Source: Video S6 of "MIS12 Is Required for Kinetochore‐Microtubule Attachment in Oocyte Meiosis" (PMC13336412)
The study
The authors delete Mis12 in mouse oocytes (Mis12 flox/flox; ZP3-Cre), film meiotic maturation in culture, and inject mRNAs to test which proteins can make up for the missing MIS12. MIS12 and NUF2 both belong to the outer kinetochore, the part of the chromosome that faces spindle microtubules.

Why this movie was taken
It shows one live Mis12-deleted oocyte injected with extra mRNA, to be compared with a control oocyte (Video S5). The matching figure (4E) says the mRNA is Nuf2; the supplementary legend says Ndc80, probably a slip. Green is EGFP-MAP4 (microtubules); magenta is H2B-mCherry (chromosomes). Single panel, confocal; 15 z-slices 3 µm apart were taken every 10 min after washing out IBMX, the drug used to hold oocytes before imaging. The printed clock (h:min:s) runs from 0 to about 15 h 12 min. Scale bar 20 µm according to the matching figure.

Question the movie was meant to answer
How do the spindle and chromosomes behave during meiotic maturation in a Mis12-deleted oocyte supplied with this mRNA?

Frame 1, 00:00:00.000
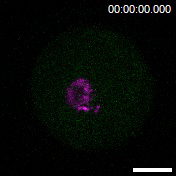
This is a fully grown mouse oocyte about to leave its long prophase I arrest. Normally, once IBMX is removed, cAMP falls, CDK1 activates, the nuclear envelope breaks down and the chromosomes condense as paired bivalents. Microtubules from acentriolar organising centres and around the chromosomes then build a spindle, which becomes bipolar, aligns the bivalents, moves to the cortex and segregates homologs into an egg and a small polar body.

Kinetochores guide this: MIS12 helps link the inner kinetochore to the NDC80 complex, whose NDC80–NUF2 arm grips microtubules. In other mouse oocyte work, NDC80 also recruits the crosslinker PRC1 to support bipolar assembly. The experiment therefore asks whether extra NUF2 (or NDC80, given the conflicting legends) lets this pathway work without MIS12.

The oocyte has not begun building a spindle: EGFP-MAP4 is faint and diffuse through the cytoplasm, with no asters or fibres. H2B-mCherry still occupies an off-centre, nucleus-like domain with a darker core, probably the nucleolus, while brighter clumps along one edge suggest condensing chromatin. One clump lies just beyond the main domain, so the nucleus may be intact or just starting to break down; without a marker for the envelope, this frame cannot tell.

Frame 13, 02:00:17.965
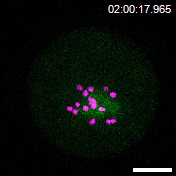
The oocyte has resumed meiosis and begun assembling microtubules, but has no bipolar spindle yet. The nuclear H2B-mCherry haze persists to about 40 minutes and is gone by 1 h, leaving bright, compact chromosomes, so the envelope probably broke down in that window. This favours an intact nucleus at the start.

EGFP-MAP4 appears faintly beside and among the chromosomes at 1 h, then grows into a diffuse cloud off to one side of the group. Breakdown probably let cytoplasmic tubulin and organising centres reach the chromosomes, where Ran-GTP promotes nucleation.

Over the next hour the clustered chromosomes separate and scatter around and across the cloud, probably bivalents carried by microtubules and motors. In other mouse oocytes, chromosomes move onto the surface of a microtubule ball at this stage; those seen centrally could lie above or below it.

Because early nucleation needs little kinetochore input, this does not yet show whether the extra mRNA replaces MIS12; bipolarity and alignment will be more telling.

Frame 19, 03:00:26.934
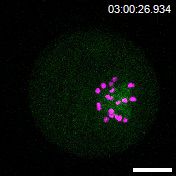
The oocyte is still in early prometaphase, with its bivalents redistributing around a microtubule mass that has no poles or chromosome plate. The dense central chromosome clump opens up, mainly between 2:20 and 2:40, and the group trailing on the side facing the cell centre closes in. By 3 h, mostly separate chromosomes ring much of the EGFP-MAP4 cloud, with a few projected over it. Microtubule motors probably drive this sorting along chromosome arms, with kinetochore grip contributing little yet.

Cloud and chromosomes also shift together by roughly 10 µm toward one side of the cortex, mostly between 2:10 and 2:40, then slow. Actin-driven forces or cytoplasmic flow could carry them, but a rolling oocyte would look similar, so this is not clear spindle migration.

EGFP-MAP4 stays diffuse and does not clearly strengthen. About two hours after probable envelope breakdown, normal mouse oocytes can also lack bipolarity, so rescue remains untested.

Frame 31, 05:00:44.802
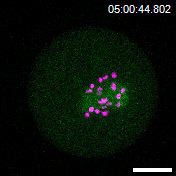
The oocyte is probably beginning to turn its microtubule ball into an elongated spindle, but it has neither two clear poles nor an aligned plate. Through about 4:20 the EGFP-MAP4 mass stays roughly rounded while bivalents keep rearranging around it. By 4:40–5:00 it broadens along one axis, reaching past the chromosomes on the flank facing the cell centre, with a slightly brighter patch on the opposite flank. Kinesin-5 sliding and sorting of organising centres normally drive such elongation; a tilted ball could look similar.

The bivalents remain spread over about 25 µm, many along the two long sides and others projected over the middle, so stable kinetochore-driven alignment is not evident.

Microtubules and chromosomes also drift about 6 µm back toward the cell centre, making the earlier cortexward shift unlikely to have been the start of lasting spindle migration. Normal mouse oocytes become stably bipolar about 3.4 ± 1.3 h after envelope breakdown (PMC7253481). At about four hours, this oocyte's elongation is therefore not clearly late, but its bivalents are not gathering into a belt across the long axis.

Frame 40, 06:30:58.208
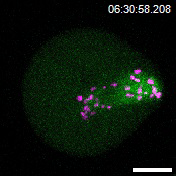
The oocyte enters what looks like anaphase I without ever aligning its bivalents. Until about 6:00 the microtubule mass lengthens, confirming the elongation suspected earlier; one end extends toward the cortex, while chromosomes stay strewn along its length with no plate. By 6:20, H2B-mCherry marks more and smaller bodies, suggesting that separase has cut arm cohesin and bivalents are splitting into homologs.

By 6:30 they form two loose groups about 40 µm end to end, one near the cell centre and one against the cortex, with a few chromosomes between. The cortex bulges around the outer group, where EGFP-MAP4 is strongest, so a polar body is probably starting to form.

Normal mouse oocytes usually reach this step later and aligned; the study's control (Video S5) does so between 10:40 and 11:00, with most chromosomes gathered near the spindle middle. Weak checkpoint signalling from kinetochores lacking MIS12 could release APC/C early, as suggested for NDC80-deleted oocytes (PMC7253481). Three Mis12-deleted oocytes without extra mRNA (Videos S2, S3 and S7) also elongate and divide unaligned, from about 6:10 to 8:00. Elongation and early anaphase are therefore not, by themselves, signs of rescue.

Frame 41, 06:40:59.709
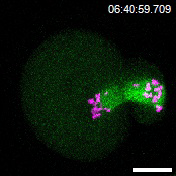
The oocyte is now dividing, which confirms anaphase I. Within ten minutes a cleavage furrow cuts between the two chromosome groups, deeper on one flank, leaving a neck roughly 20 µm wide that is still open. CDK1 inactivation normally lets central-spindle microtubules, bundled by PRC1 and centralspindlin, activate RhoA and actomyosin there.

EGFP-MAP4 strengthens on both sides of the neck and narrows through it, so microtubules are probably bundling or being squeezed together. The chromosomes gather into tighter groups near the opposite spindle ends, and only one or two trail on each side, none clearly in the neck. The groups' outer edges stay about 40 µm apart, so this is mainly stragglers catching up rather than further spindle lengthening.

The forming polar body is unusually large, about half the oocyte's diameter, probably because the long spindle's midzone lies deep beneath the cortex. Anaphase forces thus still work despite failed alignment, but overlapping chromosomes prevent judging whether homologs were shared equally.

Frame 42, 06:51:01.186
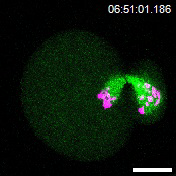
The oocyte has nearly finished cytokinesis, as the contractile ring squeezes the spindle midzone into what is probably a midbody. The furrow cuts mainly from the already deeper flank, so the opening shrinks from about 20 µm to a few micrometres at the opposite side and the spindle bends into an arch. EGFP-MAP4 now forms two bright cones meeting tip to tip with a thin dark gap. In other cells, packed PRC1-rich overlap at the midbody often excludes microtubule markers, so the gap need not mean severed microtubules or abscission.

The oocyte's chromosomes pack into one tight cluster and shift about 5 µm toward the bridge, probably drawn along as the spindle bends. Those in the polar body stay scattered through its microtubules, with one near the furrow-side edge. No H2B-mCherry lies in the bridge, so no chromosome visibly blocks division. Midzone bundling and cytokinesis thus work without prior alignment, although equal segregation remains unproven.

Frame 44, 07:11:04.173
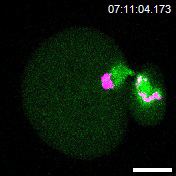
The oocyte is completing division into two compartments and dismantling its anaphase spindle. The polar body stays out as a separate lobe joined at one point, so the furrow is holding. EGFP-MAP4 falls in the oocyte's half-spindle, which shrinks to a cone tapering to the bridge, probably as midzone microtubules depolymerise. The unlabelled gap there widens to about 2 µm, which fits a maturing midbody but does not prove abscission.

The oocyte's chromosomes fuse into one solid block and move roughly 8 µm, yet stay about 15 µm from the bridge. The remnant has therefore probably swung around its anchored end as the arch relaxes, rather than pulled the chromosomes in.

The polar body's microtubules remain brighter and round up into a core. Its chromosomes rearrange around this core, some beside the bridge and others in a band opposite, perhaps because CDK1 activity is returning. They are still condensed, with no nucleus re-forming in either compartment, as expected between meiosis I and II.

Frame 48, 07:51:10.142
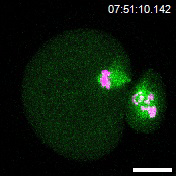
The oocyte is probably passing from anaphase I remnant to early meiosis II spindle assembly, without an interphase nucleus. Its chromosomes stay condensed in one block that barely changes until 7:41, then lengthens slightly across the remnant's axis, from about 8 to 9 µm. A thin EGFP-MAP4 rim gradually appears on the side facing the cell centre, while the old half-spindle persists on the bridge side. Returning CDK1 activity and chromosome-driven nucleation would explain microtubules on both faces. This plate-like shape could be inherited from the anaphase cluster, so it is not evidence of kinetochore-driven alignment.

The bridge's microtubules withdraw: the oocyte's narrow stalk shortens into a blunt cone, and the polar body's microtubules keep a tip toward it until about 7:30, then lose it. The midbody is probably maturing, but membrane abscission cannot be seen.

The polar body's chromosomes keep redistributing around its microtubule mass. EGFP-MAP4 there is strong through 7:41 and dips and spreads only at 7:51, which is too brief to call disassembly. Microtubule forces still move the chromosomes, but the array forms no clear bipolar spindle.

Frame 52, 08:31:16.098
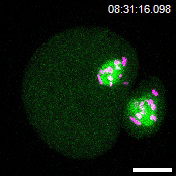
The oocyte has entered prometaphase II: it replaces the anaphase remnant with a new microtubule ball, and its compact chromosome block breaks apart around it. The block lengthens by 8:01, bends into an arc over strengthening EGFP-MAP4 by 8:11, then separates by 8:21–8:31 into bodies ringing and overlying a bright ball about 12–15 µm wide. The bridge-side cone disappears as the ball forms. CDK1 reactivation and chromosome-driven nucleation probably drive this, while motors spread the chromosomes, much as in meiosis I. This dispersal confirms that the plate-like block was not stable alignment.

The polar body does the same in parallel: its EGFP-MAP4 brightens again after the brief dip and the array rounds up.

Isolated chromosomes lie outside each ball, including one near the bridge whose origin cannot be traced. They suggest weak microtubule attachment, but early prometaphase II could look similar. Neither array is clearly bipolar. Control oocytes in earlier work re-formed a bipolar meiosis II spindle almost at once, within 0.1 ± 0.1 h of entering meiosis II (PMC7253481), so this ball may already be slow to reorganise.

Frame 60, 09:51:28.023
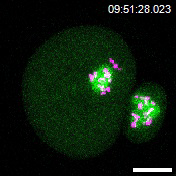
The oocyte is stalled in prometaphase II: its microtubule ball remains compact, roughly 12–15 µm across, with no clear poles, and chromosomes still ring and overlie it. Normal mouse oocytes form a meiosis II spindle in under an hour (PMC7253481), and the study's control (Video S5) has chromosomes gathered on one about two hours after anaphase I. This delay suggests failure, although a spindle seen end-on could also look round.

Chromosome attachment looks unstable. One body strays to near the cortex at 8:41, then the outliers lie closer to the ball by 9:01, and by 9:51 a string of about three extends off its cortical side. Motors probably push and recapture chromosomes without lasting kinetochore grip. The whole array also drifts about 6 µm toward the cell centre.

The polar body's array instead stretches from about 17 to 27 µm by 9:01, almost all within ten minutes, then shortens and rounds up. Its chromosomes never split into two groups and no furrow forms, so this is unlikely to be anaphase. The polar body itself lengthens from about 29 to 33 µm and shortens again, so at least part of the stretch is real rather than tilting. Kinesin-5 sliding without stable poles could push on the cortex, or the cortex could squeeze the array.

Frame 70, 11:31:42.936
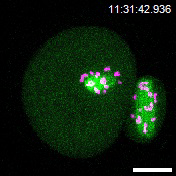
The oocyte remains in prometaphase II, now about five hours after anaphase I, when normal mouse oocytes are arrested with a bipolar, aligned spindle. Its microtubule array does not lengthen lastingly: it hovers between about 15 and 18 µm and ends near 16 µm, with EGFP-MAP4 stronger toward the cell centre and no two clear poles. The cortical-side string breaks up by 10:11, but two or three chromosomes stay just outside the array to the end, and the rest form no plate. Lasting kinetochore grip is probably still missing, so the extra mRNA does not visibly restore alignment.

The polar body's array lengthens again to about 22 µm by 10:11, looks short and round at 11:01, then reaches about 25 µm at 11:11 and 28 µm at 11:31. Chromosomes near both ends at 10:41 are intermingled again by 11:01, arguing against anaphase. The polar body lengthens with its array after 11:01, from about 29 to 33 µm, as in the earlier stretch. Array and cortex are therefore probably coupled mechanically, with unstable kinesin-5-driven sliding pushing outward or the cortex squeezing inward. Tilting in depth could still exaggerate the array's change.

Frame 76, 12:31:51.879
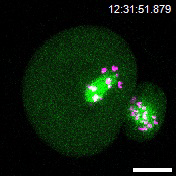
The oocyte's meiosis II microtubule array finally becomes a spindle-like structure, but its chromosomes still do not align. It stays short and broad until about 12:11, then narrows and lengthens to roughly 19 µm by 12:31, with denser EGFP-MAP4 and one end pointing toward the cortex. Kinesin-5 sliding and microtubule bundling probably drive this, so the long stall was partly a delay in elongation. In earlier work, many oocytes lacking NDC80 also formed bipolar meiosis II spindles with severe misalignment (PMC7253481), so late elongation need not reflect the extra mRNA.

Chromosomes collect into a few clumps near the cell-centre end and a loose group at and beyond the cortical end, leaving the middle largely empty. This is not convincing anaphase II: several cortical-side bodies were already outliers, and no furrow forms. More likely, motors gather chromosomes near the ends without kinetochore grip to centre them, so elongation and alignment come apart, as in meiosis I.

The polar body's array shortens unevenly from about 28 to 15 µm and dims slightly. The polar body also shortens from about 33 to 29 µm, supporting mechanical coupling between array and cortex, though tilting may add to the change.

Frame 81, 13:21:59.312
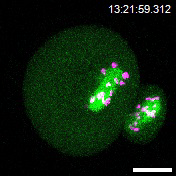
The oocyte keeps lengthening its meiosis II spindle, from about 19 to 25 µm, but still cannot hold its chromosomes at the middle. Clumps near the cell-centre end merge by 13:01, then spread back along the spindle by 13:21. This repopulation of the middle, with no furrow, strengthens the case against anaphase II. Motors probably carry the chromosomes back and forth without lasting kinetochore grip, while two bodies stay beyond the cortical end throughout.

The poles look unequal: EGFP-MAP4 is dense at the cell-centre end, while the cortical end broadens and stays fainter, suggesting weak pole focusing, though tilt could contribute. The spindle also turns by roughly 25° after 13:01, so its cortical anchoring is probably weak.

The polar body's array lengthens to about 22 µm by 12:51 and then swings round the opposite way by 13:11, so simple rolling of the whole oocyte cannot explain both turns. The polar body's outline hardly turns, so its array rotates inside it. By 13:21 its microtubules and chromosomes concentrate toward the polar body's outer end, leaving a trailing string rather than two segregated sets.

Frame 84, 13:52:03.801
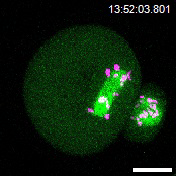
The oocyte now holds its meiosis II spindle at about 26 µm, so elongation has paused, yet chromosomes again leave the middle. Two bodies beside the cell-centre end move outward and, by 13:42, flank or pass the EGFP-MAP4-dense pole. Others from the middle join the cortical-end group, while one clump and a flank straggler barely move. Pole-directed motors such as dynein, or transport along microtubules past weakly focused poles, could do this when kinetochores lack a lasting grip to balance them. With no furrow, no further lengthening and chromosomes beyond both ends, this still looks like failed congression rather than anaphase II. The spindle turns less than 10°, so its earlier swing has slowed.

The polar body's array keeps its length of about 20 µm until 13:42, then rounds up to about 15 µm within ten minutes. Its chromosomes briefly form a bar along the array's axis, not across it as a metaphase plate would, then spread into an irregular arc. Sliding without stable poles fits, but the polar body itself shortens only by about 1 µm, so tilting probably exaggerates the change.

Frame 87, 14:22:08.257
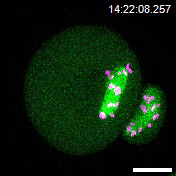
The oocyte keeps its meiosis II spindle near 25–27 µm, so length is now fairly steady, but its chromosomes redistribute again. Some of the cortical-end group moves inward, bringing two clumps toward the middle by 14:12–14:22, while the cell-centre clump splits and one part reaches the pole. These mixed directions again argue against anaphase II, as does the absence of a furrow. Motors probably dominate without balanced, lasting kinetochore attachments, so bipolarity still persists without a plate.

The spindle's broad cortical end becomes more compact and the spindle turns by roughly 10°. Microtubule bundling could tighten that end, although tilt could also narrow it; cortical anchoring still looks loose.

The polar body's array stretches from about 15 to 25 µm by 14:12, then stops as it spans much of the compartment. EGFP-MAP4 dims, and chromosomes spread along its whole length rather than separate into two sets. The polar body lengthens by 2–3 µm at the same time, so the array and cortex probably act on each other, though re-orientation in depth could contribute.

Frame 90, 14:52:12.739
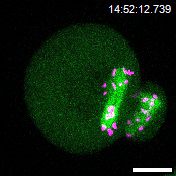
The oocyte stretches and narrows its meiosis II spindle a little more, from about 27 to 31 µm, while chromosomes leave the middle again. The large central clump travels more than 10 µm toward the EGFP-MAP4-dense pole, mostly by 14:42, and approaches the chromosomes already there, while others sit at or beyond that pole. The cortical-side group stays loose, and two bodies now lie off the spindle's flank. One mass moving towards one pole is not how sisters separate in anaphase II, and no furrow forms, though slight lengthening with an empty middle makes that distinction weaker than before. Pole-directed motors without balancing kinetochore attachments remain the likelier cause.

The spindle hardly turns now, only about 5°, and lies nearly parallel to the cortex facing the polar body.

The polar body's array persists, but by 14:52 EGFP-MAP4 concentrates toward the polar body's outer end and thins toward the other. Chromosomes remain strung along the array, so there is still no segregation into two sets.

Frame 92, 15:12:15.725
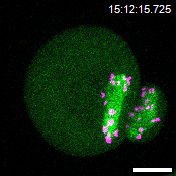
The oocyte ends the recording in an unresolved meiosis II, nearly nine hours after anaphase I, with a long spindle that still cannot align its chromosomes. Spindle length holds near 31–33 µm, and the whole structure slides about 3 µm along the cortex facing the polar body, consistent with loose cortical anchoring. The large clump splits: one part lags as the spindle slides, while others string out to the pole nearest the polar body. The opposite group draws closer to its own end, leaving the middle nearly empty. This resembles slow anaphase II, but there was no prior plate or furrow, and the countable H2B-mCherry bodies do not jump in number as they did at anaphase I. Unbalanced motor transport therefore remains likelier, although overlap could hide some splitting.

The polar body's array spreads through its compartment, and EGFP-MAP4 evens out along it, so the earlier concentration was temporary. Its chromosomes remain scattered.

In this oocyte, microtubule assembly, elongation and cytokinesis proceed, but the extra mRNA does not visibly restore chromosome alignment. Mis12-deleted oocytes without extra mRNA (Videos S2, S3 and S7) also elongate their spindles in both meioses without a plate. This oocyte therefore shows no clear benefit over deletion alone.

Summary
The oocyte must build a spindle without centrioles, and kinetochores should then hold its chromosomes at the middle. H2B-mCherry leaves its nuclear pattern between about 0:40 and 1:00, so envelope breakdown probably falls there. EGFP-MAP4 then shows a microtubule mass that chromosomes surround and scatter over. The mass elongates from about 4:40, but no plate forms. Anaphase I begins by 6:20, and by 6:51 cytokinesis has almost closed, producing an unusually large polar body.

Without re-forming a nucleus, the oocyte builds a new microtubule ball by 8:31. It stays short until about 12:11, then lengthens from roughly 19 µm at 12:31 to 32 µm at the end, while chromosomes shift along it and gather toward both ends. The polar body assembles its own array, which repeatedly stretches and shortens. Nucleation, elongation and cytokinesis therefore work, but alignment does not. Motors and microtubule sliding probably dominate over lasting kinetochore grip, although neither attachments nor motors were labelled.

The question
The movie answers it partly: this oocyte shows no visible rescue of alignment. Its spindle elongates and it divides with bivalents apparently split, but chromosomes never form a plate in either meiosis. The 6:30 frame shows anaphase I with stragglers; 8:31 shows scattered chromosomes around a ball; 13:21 and 15:12 show an elongated meiosis II spindle with chromosomes at and beyond its ends.

The comparison movies sharpen this. The control (Video S5) gathers most chromosomes near the spindle middle, enters anaphase I between 10:40 and 11:00, and gathers them again in meiosis II. Mis12-deleted oocytes without extra mRNA (Videos S2, S3 and S7) elongate, divide unaligned between about 6:10 and 8:20, and form long, unaligned meiosis II spindles. Before anaphase, this oocyte's chromosomes are spread along the spindle at least as widely as theirs. Elongation therefore cannot be credited to the mRNA. One oocyte per condition cannot exclude a small benefit, such as more frequent bipolarity. The movie also cannot settle Nuf2 versus Ndc80, protein levels, recruitment to kinetochores, or whether chromosomes were shared equally.

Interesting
1. The oocyte enters anaphase I unaligned, about 5.5 h after probable envelope breakdown and more than four hours before the S5 control. The unrescued deletions are also early, and NDC80-deleted oocytes show checkpoint defects (PMC7253481), so checkpoint signalling may be weak without MIS12. The event is clear; the cause is uncertain. Test with MAD2 staining, a securin-degradation reporter, and nocodazole or APC/C inhibition.

2. The polar body is about 30 µm long, half the oocyte's diameter, and its array stretches and shortens for hours. The polar body's outline often lengthens with it by 3–5 µm, so much of this is probably real and mechanically coupled, with tilt adding to it. Large polar bodies with changing arrays also occur in the unrescued deletions. Long spindles whose slow midzones trigger deep furrowing enlarge polar bodies in other mouse oocytes (PMC7341875). Inherited cytoplasm with CDK1 activity could sustain the array. Test by tracking spindle depth in 3D, measuring CDK1 activity, and inhibiting kinesin-5 or actomyosin to see which side drives the stretching.

3. The meiosis II spindle stalls as a ball for nearly four hours, then lengthens by about two-thirds after 12:31 as its middle empties. NDC80-deleted oocytes can also build bipolar but misaligned meiosis II spindles, helped by cytoplasm richer in factors such as PRC1 (PMC7253481), so elongation may not need kinetochores. Unopposed kinesin-5 sliding is my preferred guess; slow anaphase II or early sister separation is possible. Test with chromosome and kinetochore counts, cohesin and securin reporters, PRC1 depletion, and late kinesin-5 inhibition.

